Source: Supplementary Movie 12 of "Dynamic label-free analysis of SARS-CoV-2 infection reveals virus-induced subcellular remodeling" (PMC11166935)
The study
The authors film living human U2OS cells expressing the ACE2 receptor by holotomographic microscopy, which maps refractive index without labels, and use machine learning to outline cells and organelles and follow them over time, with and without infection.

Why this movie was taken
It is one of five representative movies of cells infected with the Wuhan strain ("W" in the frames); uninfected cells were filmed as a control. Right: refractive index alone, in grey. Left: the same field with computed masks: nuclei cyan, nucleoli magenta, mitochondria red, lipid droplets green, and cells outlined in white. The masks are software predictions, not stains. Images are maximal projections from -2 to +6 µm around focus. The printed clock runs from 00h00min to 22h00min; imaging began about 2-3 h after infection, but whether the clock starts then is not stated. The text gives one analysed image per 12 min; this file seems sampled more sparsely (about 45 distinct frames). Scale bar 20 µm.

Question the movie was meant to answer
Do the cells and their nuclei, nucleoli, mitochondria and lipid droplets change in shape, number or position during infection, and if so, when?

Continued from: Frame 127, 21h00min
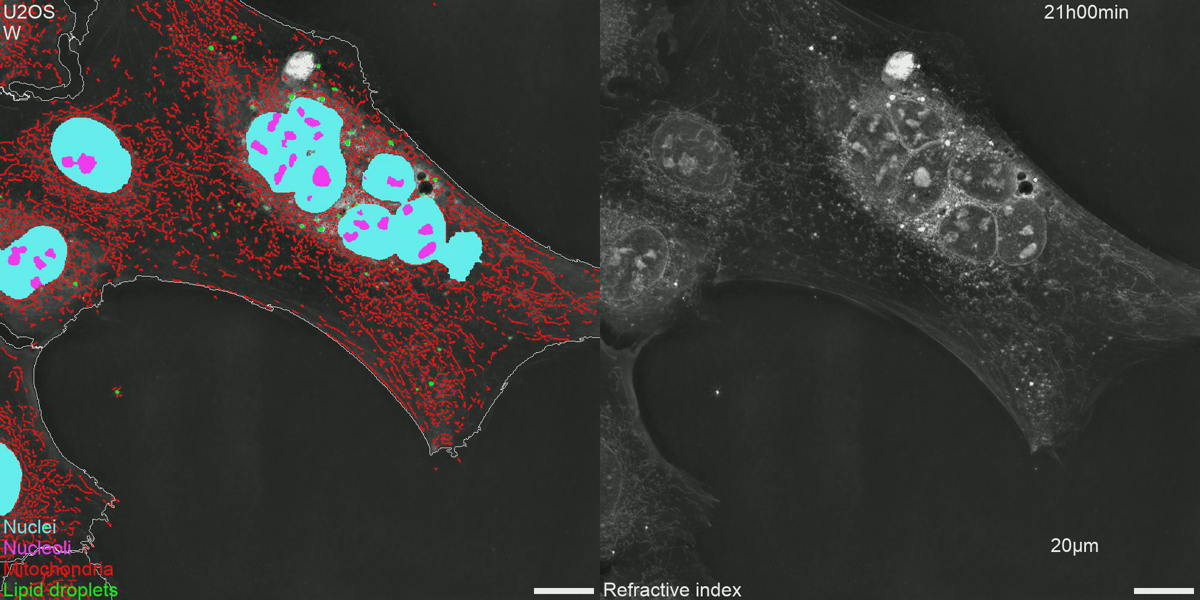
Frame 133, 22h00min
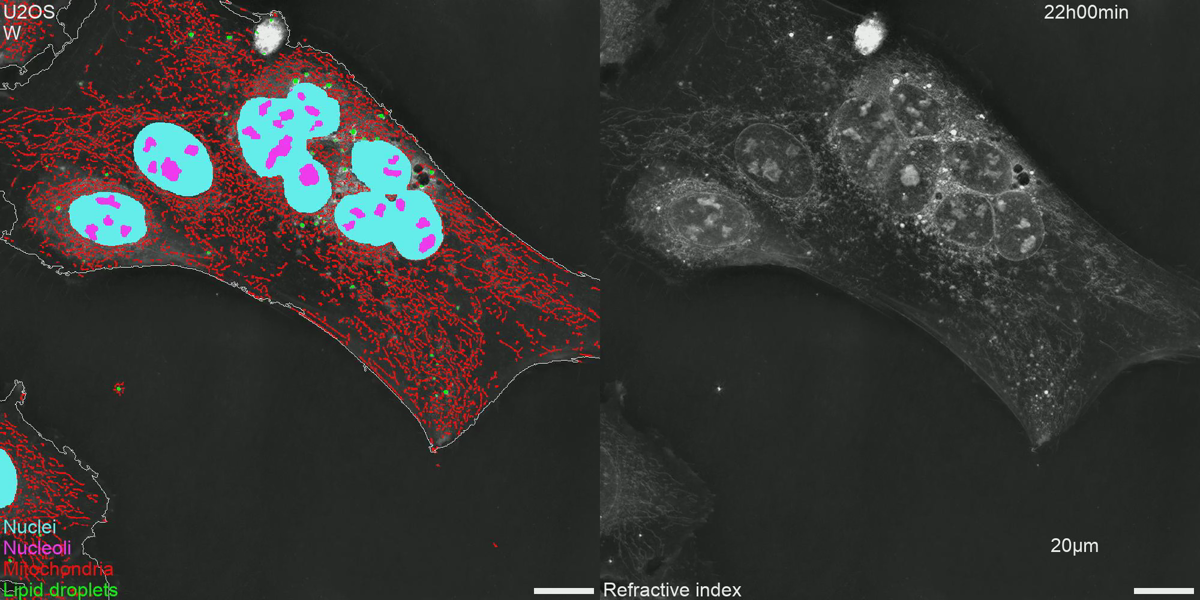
The apparent syncytium is still drawing in its newest nucleus, while the six-nucleus cluster has nearly stopped compacting. That seventh nucleus advances another 27 µm or so at a steady pace, with long mitochondrial threads aligned behind it. This supports fusion followed by transport on microtubules, though crawling under an overlapping lamella remains possible. The six nuclei hold a ring around dense granules, each with its own rim, and the false extra mask is gone.

The cell below moves inward about 29 µm, faster in the second half hour, leaving retraction fibres as the lower-left neighbour recoils. Its thick body and tapered front stay distinct against the sheet, so it has probably not fused yet.

Predicted lipid droplets reach about 36-41, and several now lie inside the nuclear ring. From other work, SARS-CoV-2 raises droplet numbers and its proteins and double-stranded RNA lie close to them (PMC7773323), so this could reflect infection, but no viral marker is shown. Beside the cluster, mitochondria look granular and rounded, while threads persist in the arms.

Three small vacuoles cluster beside the nuclei, and the granular body still slides along the edge. Nucleoli persist. The clearest changes are therefore late, from about 17h30min: probable cell fusion, nuclear gathering and a sustained rise in lipid droplets, whereas vacuolation fluctuated.

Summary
SARS-CoV-2 enters these U2OS cells through ACE2 and, from other work, copies its RNA on remodelled ER membranes; spike on infected cells can bind ACE2 on neighbours and fuse them (PMC8104966). For about 17 h on the clock, ordinary motility dominates. Cells push out lamellae, stretch their tails and recoil, probably as adhesions yield to actomyosin tension; nuclei broaden and narrow with them, and mitochondrial length and vacuoles fluctuate. One cell rounded from 12h30min and stayed compact to 18h30min, but kept an intact nucleus. From 17h30min, borders between the central, right-hand and upper cells disappeared, and the rounded cell joined them by 19h00min. Six nuclei then gathered into a ring around dense granules, the chain shortening from about 120 to 60 µm between 19h00min and 21h00min, while the cytoplasm stayed spread. A seventh nucleus followed from 20h30min. Over the same hours predicted lipid droplets rose from about 5 to 36-41 in the field. Fusion, with dynein- or actomyosin-driven gathering, is the likeliest reading, but content mixing was not shown.

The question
Partly answered, and yes for two features. Nuclear position and the number of nuclei per cell body change clearly and late: compare separate cells at 11h30min, and the borders still present at 17h00min, with the cluster at 22h00min. Two uninfected control fields that I sampled up to 37h00min show no such cluster, while another Wuhan field forms them by about 16-22 h. Predicted lipid droplets also rise, from about 0.5 to 3 per 1000 µm² of cell between 17h00min and 22h00min, so pooling alone does not explain it; the two controls stay at 0.5-1.7. Early nuclear broadening and narrowing mostly follow cell spreading; in the cluster, the six nuclei lose about 30% of their summed projected area, partly through overlap. Nucleoli persist without a clear change in form, though missing or false masks make counts unreliable. Predicted mitochondrial lengths show no sustained fall, although mitochondria beside the late cluster look granular and rounded. Vacuoles come and go and also occur in controls. With one field, no viral marker and an uncertain clock offset from infection, viral cause and exact onset are supported, not proven.

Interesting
First, droplets accumulate as the cells join, several of them inside the nuclear ring. In a field where Syncytin-1 rather than virus drives fusion, droplet density instead falls over the first 24 h, so fusion alone may not raise it. SARS-CoV-2 infection increases droplets in other human cells, and viral proteins and double-stranded RNA lie close to them in Vero cells (PMC7773323). I am confident of the rise, less of its cause; a droplet dye with viral RNA staining, with and without a DGAT1 inhibitor, would test it.

Second, the nuclei gather tightly without merging. The Syncytin-1 cells do the same, so gathering probably follows from sharing cytoplasm rather than from infection. I am fairly sure of this, less of the motor; a two-colour mixing test with spike-blocking antibody would test fusion here, and tubulin and centrosome markers with dynein or myosin inhibitors the motor.

Third, the central nucleus keeps one large nucleolus, with one or two small ones beside it, from 00h00min to 22h00min, next to nuclei with several. Nucleolar organisation may therefore be set within each nucleus and survive hours of shared cytoplasm. I am moderately sure; NPM1 or fibrillarin imaging through fusion would test it.

Fourth, one cell stayed round for hours, then flattened as it apparently joined its neighbours. Weak adhesion might favour fusion, or fusion might simply have restored spreading. With one example this is a guess; many cells should be scored with membrane and adhesion markers, with and without fusion block.

